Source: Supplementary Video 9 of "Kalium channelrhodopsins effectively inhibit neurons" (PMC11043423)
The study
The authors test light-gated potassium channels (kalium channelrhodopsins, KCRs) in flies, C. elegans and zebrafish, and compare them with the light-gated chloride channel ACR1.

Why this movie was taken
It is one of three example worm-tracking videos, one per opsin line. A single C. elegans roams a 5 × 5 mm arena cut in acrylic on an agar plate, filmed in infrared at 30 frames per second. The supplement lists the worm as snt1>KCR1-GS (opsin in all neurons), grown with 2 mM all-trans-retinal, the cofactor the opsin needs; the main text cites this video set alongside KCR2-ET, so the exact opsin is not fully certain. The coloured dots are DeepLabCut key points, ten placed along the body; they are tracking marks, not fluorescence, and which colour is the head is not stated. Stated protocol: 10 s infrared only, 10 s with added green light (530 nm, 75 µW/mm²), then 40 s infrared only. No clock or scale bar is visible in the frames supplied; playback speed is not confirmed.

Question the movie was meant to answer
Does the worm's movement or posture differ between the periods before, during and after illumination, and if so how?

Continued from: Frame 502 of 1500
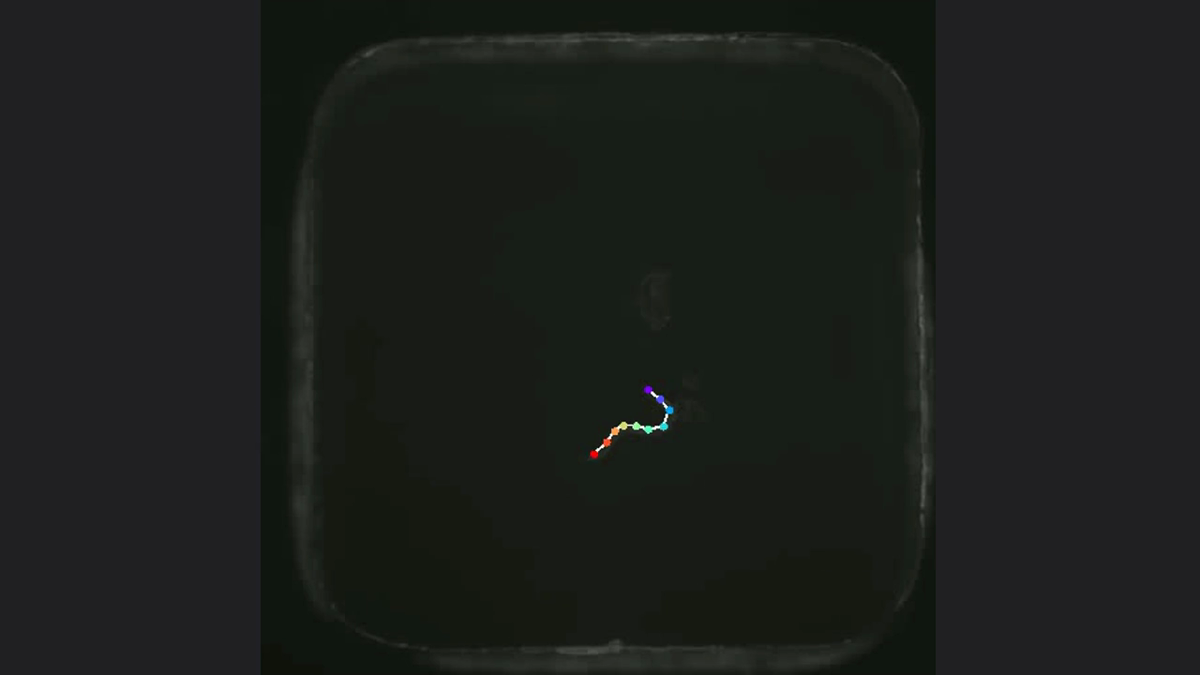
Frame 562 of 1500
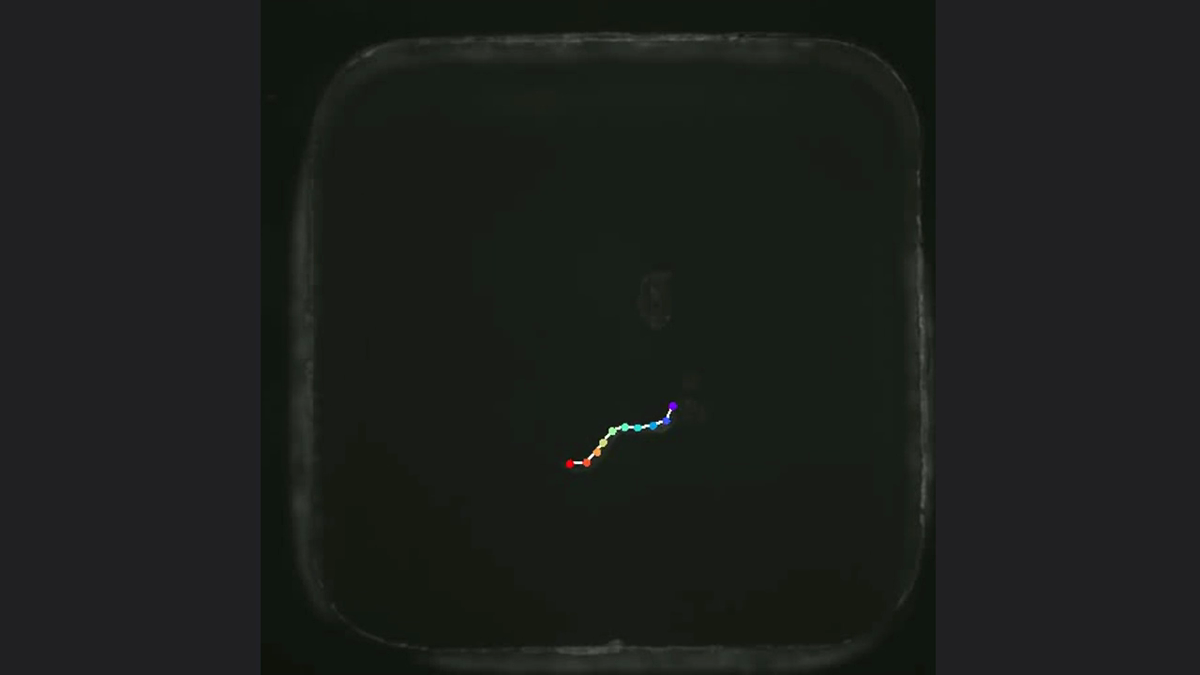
The worm recovers almost at once in the dark, as expected if the potassium channels close and the neurons escape hyperpolarization. It stays arrested for roughly 0.7 s. By about 1.4 s after light-off it has slid nearly 0.1 mm violet end first along its own track, and it then stops. Between about 1.5 and 2.5 s it crawls red end first by some 0.3 mm, averaging near 0.3 mm/s and peaking near 0.4 mm/s, against a baseline peak just under 0.3 mm/s. The bends stay nearly fixed on the agar while the body slides through them, and the red tip starts a new one, so a propagating wave is back.

This timing supports reversible, light-dependent silencing, though one worm cannot exclude a coincidental restart. If the violet end is the head, a short forward slide preceded a fast reversal, probably as the command circuits regained activity. The KCR1-ET companion also makes its fastest run red end first, just before a deep violet-end bend, like a reversal followed by a turn. The extra speed could reflect post-inhibitory rebound, but reversals are often brisk and baseline speed varies too. Such rapid recovery also shows that the muscles remained able to contract.

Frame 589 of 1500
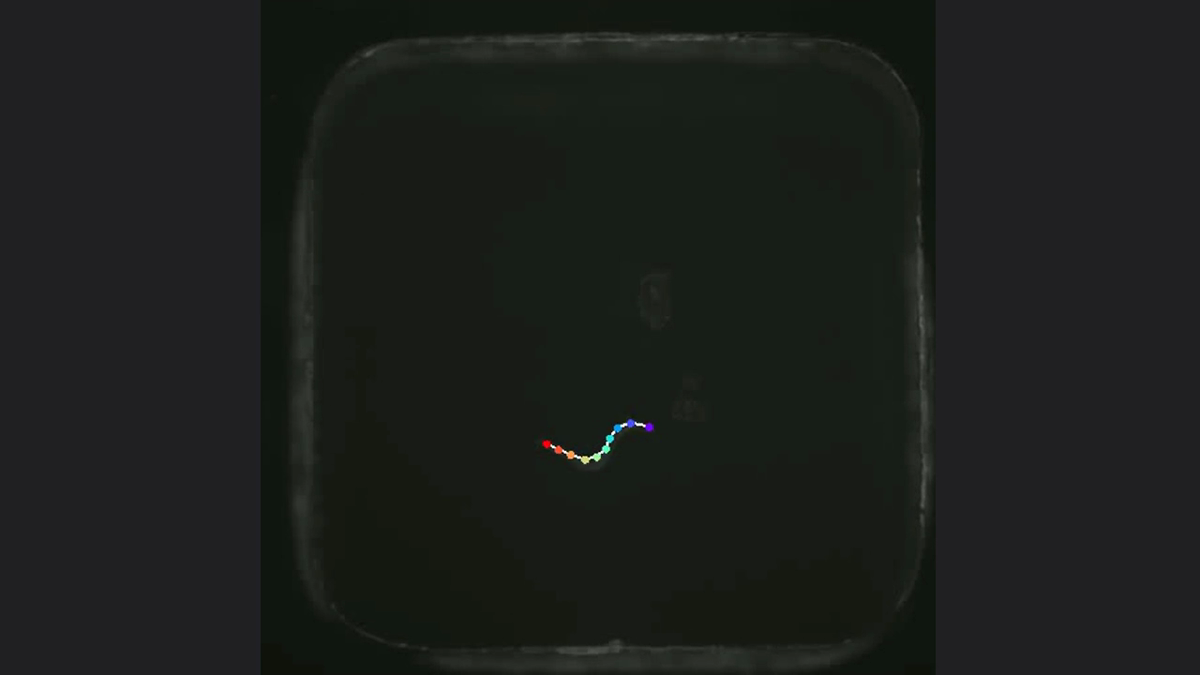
The worm keeps crawling red end first, so the recovered motor circuit now carries bends through nearly the whole body. It slides along its track in small steps without a clear stop, covering roughly 0.26 mm over the interval (about 1.1 s). The bend near mid-body stays almost fixed on the agar as the body passes through it and ends up near the violet end. The bend behind the red tip, likewise nearly fixed, broadens and shifts to mid-body. The violet end's curl gives way to the opposite curve.

Passing both bends back in order needs contraction and relaxation to alternate along the body, so excitatory and probably inhibitory motor neurons are working again, about 3.5 s after light-off. Average speed, near 0.24 mm/s, is back within the baseline range, so the earlier surge was short-lived; that would fit rebound but also ordinary variation. The wave starts at the red end because that end leads, so it does not identify the head: in worms generally, bends start at the tail during backward crawling.

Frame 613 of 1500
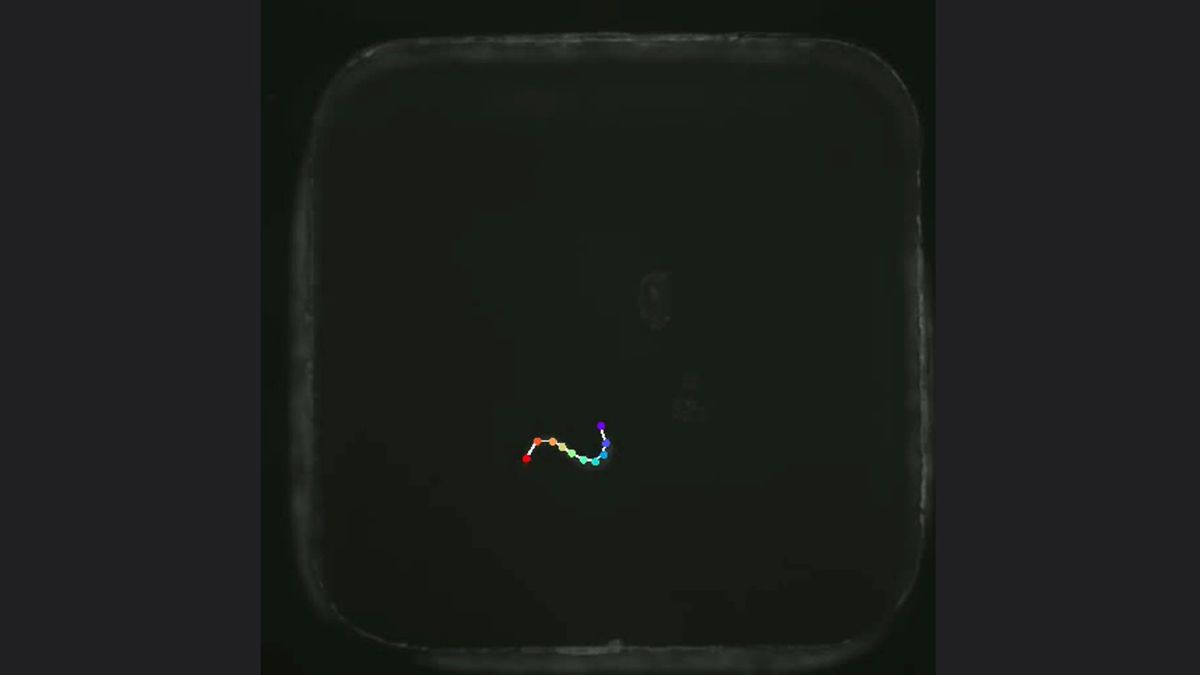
The worm keeps crawling red end first, so rhythmic motor output is now sustained to about 4.5 s after light-off. The mid-body advances in uneven steps, about 0.2 mm in roughly 1 s, within the baseline range. The main bend slips back only slightly on the agar as the body slides through it, moving from around key points four to six to about seven or eight. The red tip starts a new, opposite bend, and the crest near the violet end runs off the body.

A fresh bend at the leading end in alternation with the last suggests that the rhythm-generating circuit there is cycling again, with the segments behind probably following through motor-neuron coupling and proprioception. Worms can do this in either direction, so the pattern fits sustained backward crawling with a violet head or forward crawling with a red one.

The violet end, after moving fastest early on, curls inward of the track the body had occupied and almost stops by the close. That could be active bending of this end or sideways slip; it does not yet show a change of direction.

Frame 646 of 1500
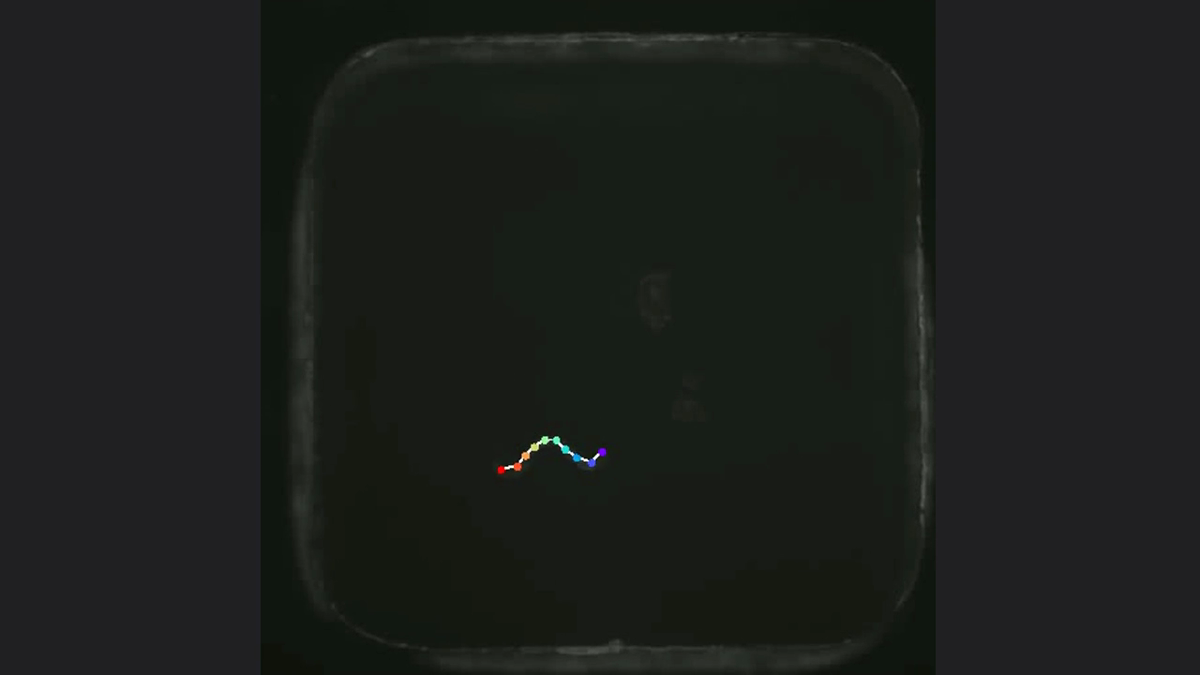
The worm keeps crawling red end first, passing the bend it had just made at the red tip back through the body, so the recovered rhythm generator is driving complete waves about 5.8 s after light-off. The crest moves from near key points two and three to five and six while staying nearly fixed on the agar, and the opposite bend moves from about key points seven and eight to nine. As the body flattens behind the red tip, a further opposite bend begins at key point two, so successive swings of the leading end still alternate and propagate.

The violet end keeps its hooked shape, because the last bend has reached it and sharpened there as it is drawn along. The inward curl in the last note was therefore part of the passing wave and did not start a change of direction.

Speed is uneven: about 0.3 mm/s over the first 0.6 s, then roughly 0.1 mm/s, slowing along the whole body. The directional command is probably weakening briefly. Similar slowing occurred at baseline, so it need not reflect lingering opsin current.

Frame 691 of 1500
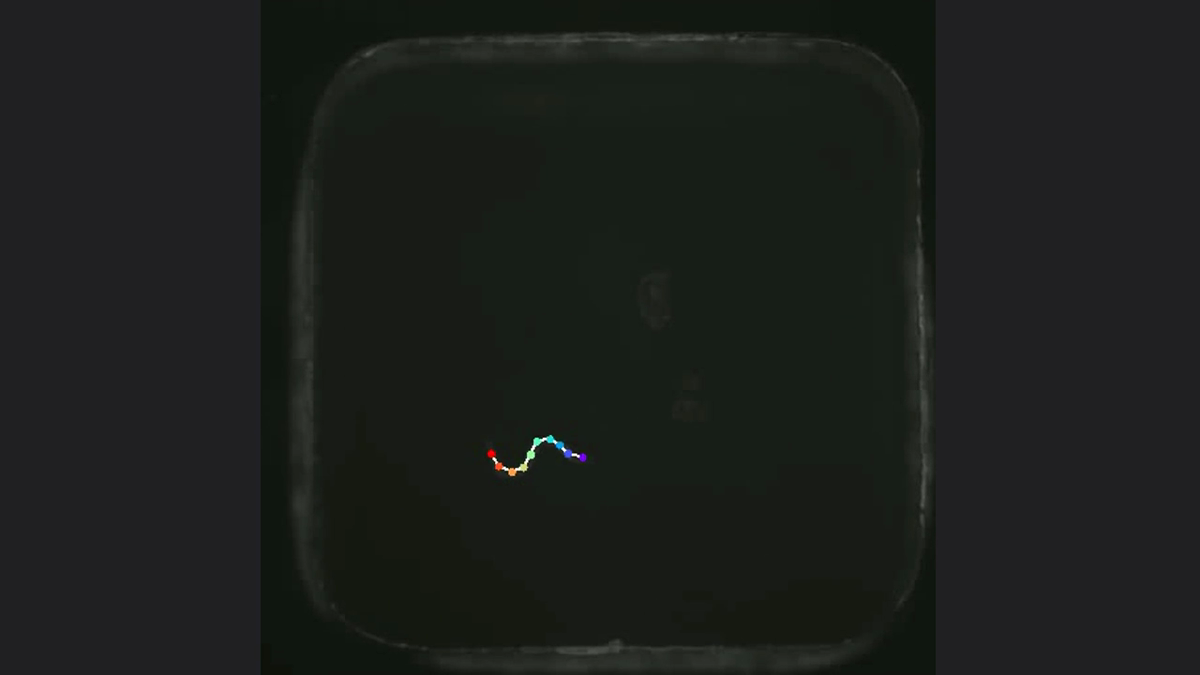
The worm makes one more red-led advance and then nearly stops about 7.6 s after light-off, so its crawling drive has waned again after a brief recovery. It begins slowly, as the last note left it. It then slides along its track for about 0.9 s near 0.14 mm/s, and barely creeps for the final 0.6 s, covering roughly 0.15 to 0.2 mm in all.

The bend begun behind the red tip deepens and moves from key point two to three, while the mid-body crest, nearly fixed on the agar, passes from points five and six to six and seven. The bend at the violet end shallows as it runs off the body. The red tip curves steadily to one side, probably from muscles contracting on the inside of the bend, without yet swinging back.

The waves remain ordered, so the slowing looks like reduced command drive rather than lost coordination. Similar stalls at baseline make residual opsin current an unnecessary explanation, and nothing yet shows a change of direction. If the violet end is the head, the whole run since about 1.5 s after light-off, some 1.2 mm, was one long reversal.

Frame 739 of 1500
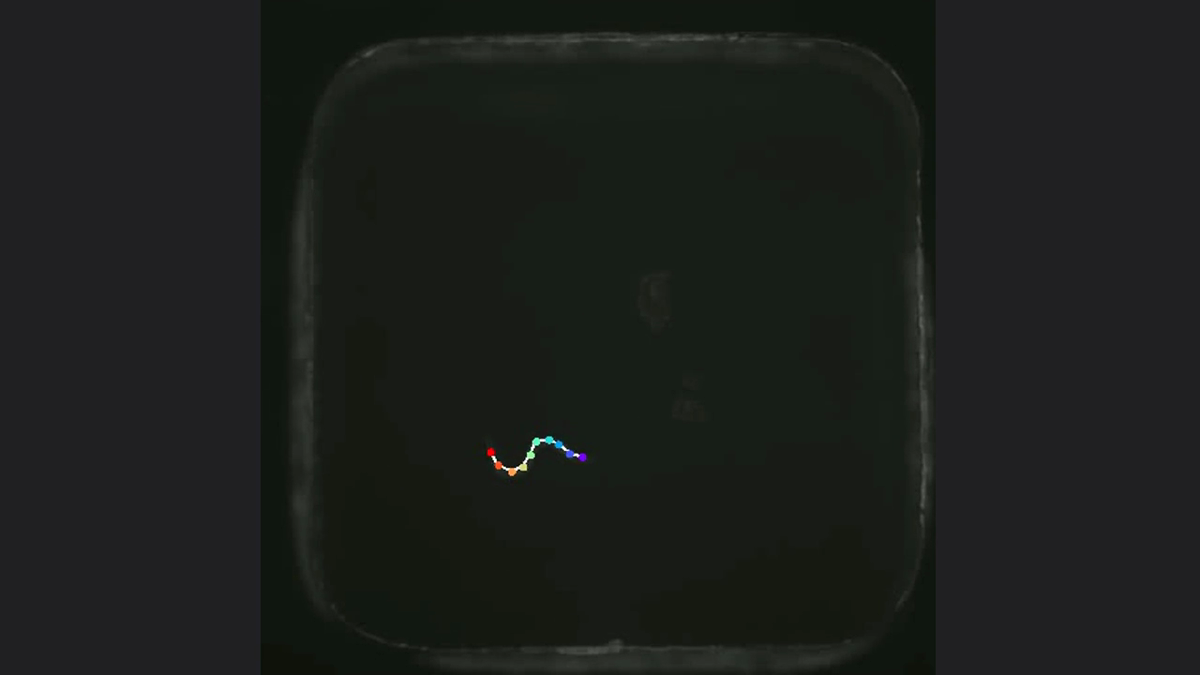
The worm has stopped completely, holding both bends for about 1.9 s, until some 9.5 s after light-off. The key points stay within roughly 0.02 mm of where they began, and neither bend moves along the body. The slight shifts at the red tip and near the violet end are no larger than tracking jitter, so they are not evidence of a new wave or a change of direction.

With the preceding creep, near-stillness has now lasted about 2.5 s in the dark. Low command drive with persistent muscle tone is the likeliest cause, because the worm had already made full waves since light-off and also paused at baseline. Residual opsin current cannot be excluded.

Neither end visibly swings here, unlike the baseline pauses, in which the violet end curled by about 0.1 mm. Lack of end swings therefore does not by itself mark silencing in the light: a dark stop can look the same at this tracking resolution. The light arrest still stands out mainly by its length and timing.

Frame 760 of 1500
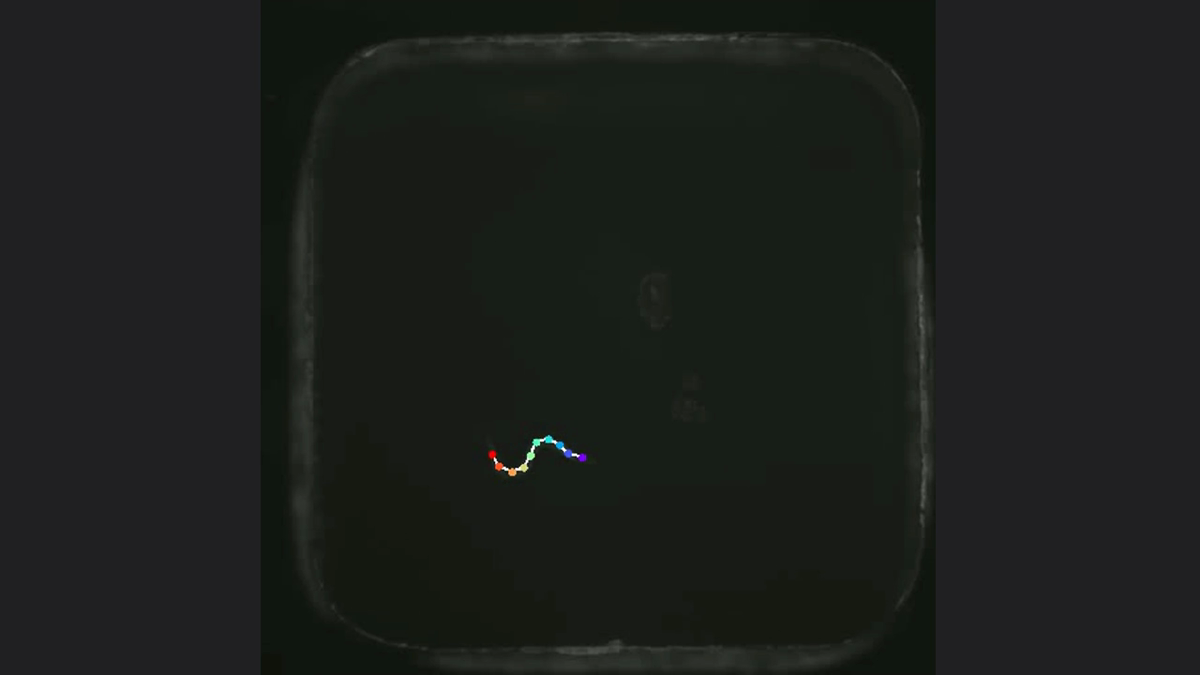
The worm stays stopped for another 0.8 s, to about 10.4 s after light-off, so neither forward nor backward drive has re-engaged. Both bends keep their place along the body. The small shift at the red tip, about 0.02 mm, is no larger than tracking jitter and is not a head swing or the start of a reversal.

With the preceding creep, this near-still spell now lasts about 3.4 s, longer than either baseline pause (each roughly 2 s or less). Outlasting the baseline pauses is therefore weaker evidence for silencing than I suggested, since this worm also stops for longer in the dark. The light-period slowing still lasted about three times as long and began soon after light onset.

Low command drive remains the likeliest cause, because full bending waves returned before this stop. A delayed after-effect of silencing or of the green light itself is possible, and one worm cannot separate these.

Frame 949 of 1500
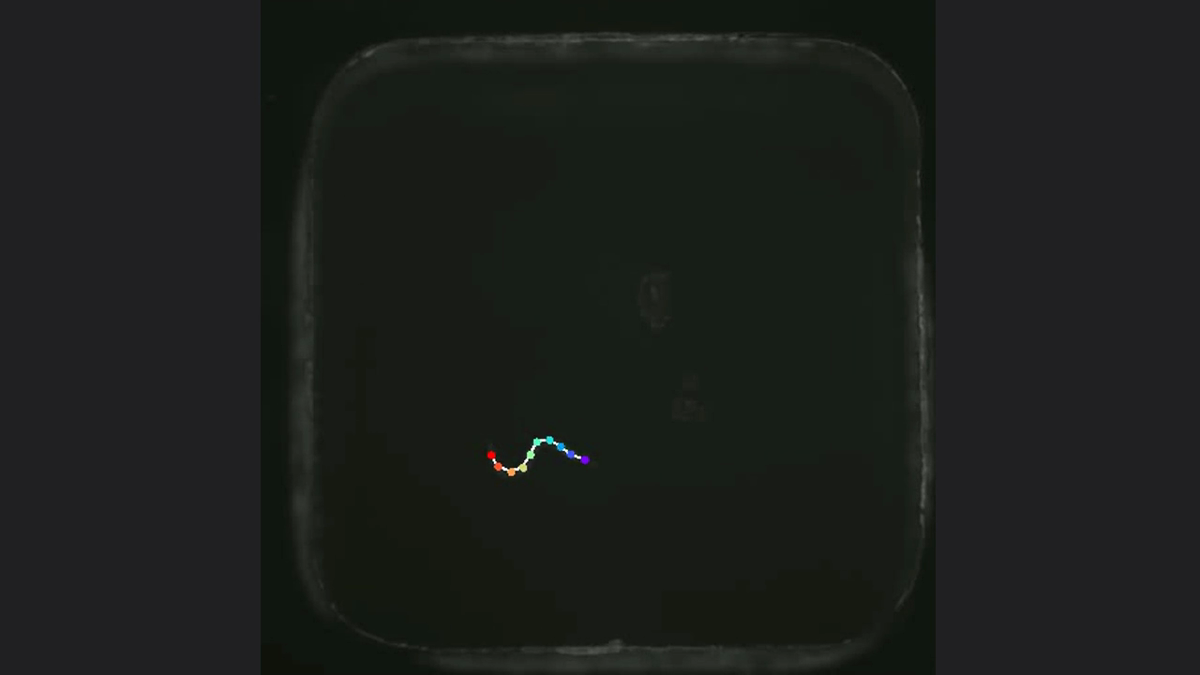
The worm stays stopped for a further 7.5 s, to about 18 s after light-off, with both mid-body bends in place and no wave passing along them. The violet end straightens very slowly by roughly 0.02 to 0.03 mm, barely above tracking jitter. That could be slight loss of bending tension, but is too small to count as crawling or foraging.

With the preceding creep, near-stillness has now lasted about 11 s in the dark, as long as the illumination itself. My earlier point that the light-period slowing lasted three times longer no longer holds: duration no longer separates the two, leaving timing around light-on and light-off as the main evidence.

This is also more than a brief gap in command drive. The circuit is probably in a sustained low-activity state, either spontaneous quiescence or a delayed after-effect of pan-neuronal silencing or green light. Channels simply staying open is less likely, because ordered waves returned first. One worm cannot decide between these.

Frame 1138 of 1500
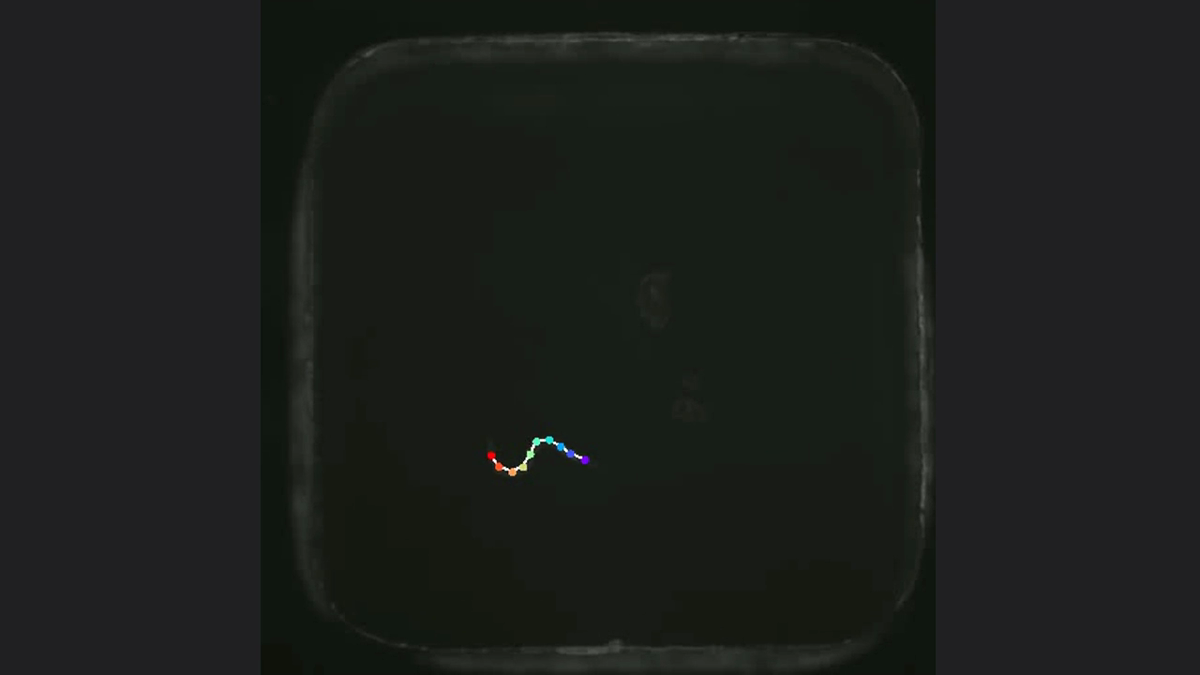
The worm stays arrested for another 7.6 s, to about 25.5 s after light-off, so its motor circuit remains in the low-activity state. Both bends hold their places, neither end makes a resolvable swing, and differences along the body are within tracking jitter. The slow straightening suspected at the violet end has not continued, so there is no sign of progressive unbending.

With the preceding creep, near-stillness has now lasted about 18 to 19 s in the dark, longer than the illumination. Recovery from the light was therefore quick but not sustained. The candidates are still spontaneous quiescence or a delayed after-effect. In other work, stimulating the stop and sleep neuron RIS freezes worms in their current posture while muscle tone is kept (PMC6736843), which would look like this, but nothing here tests whether RIS is involved. A slack body held in these bends by agar friction would look the same, so the steady shape does not show whether the muscles are still active.

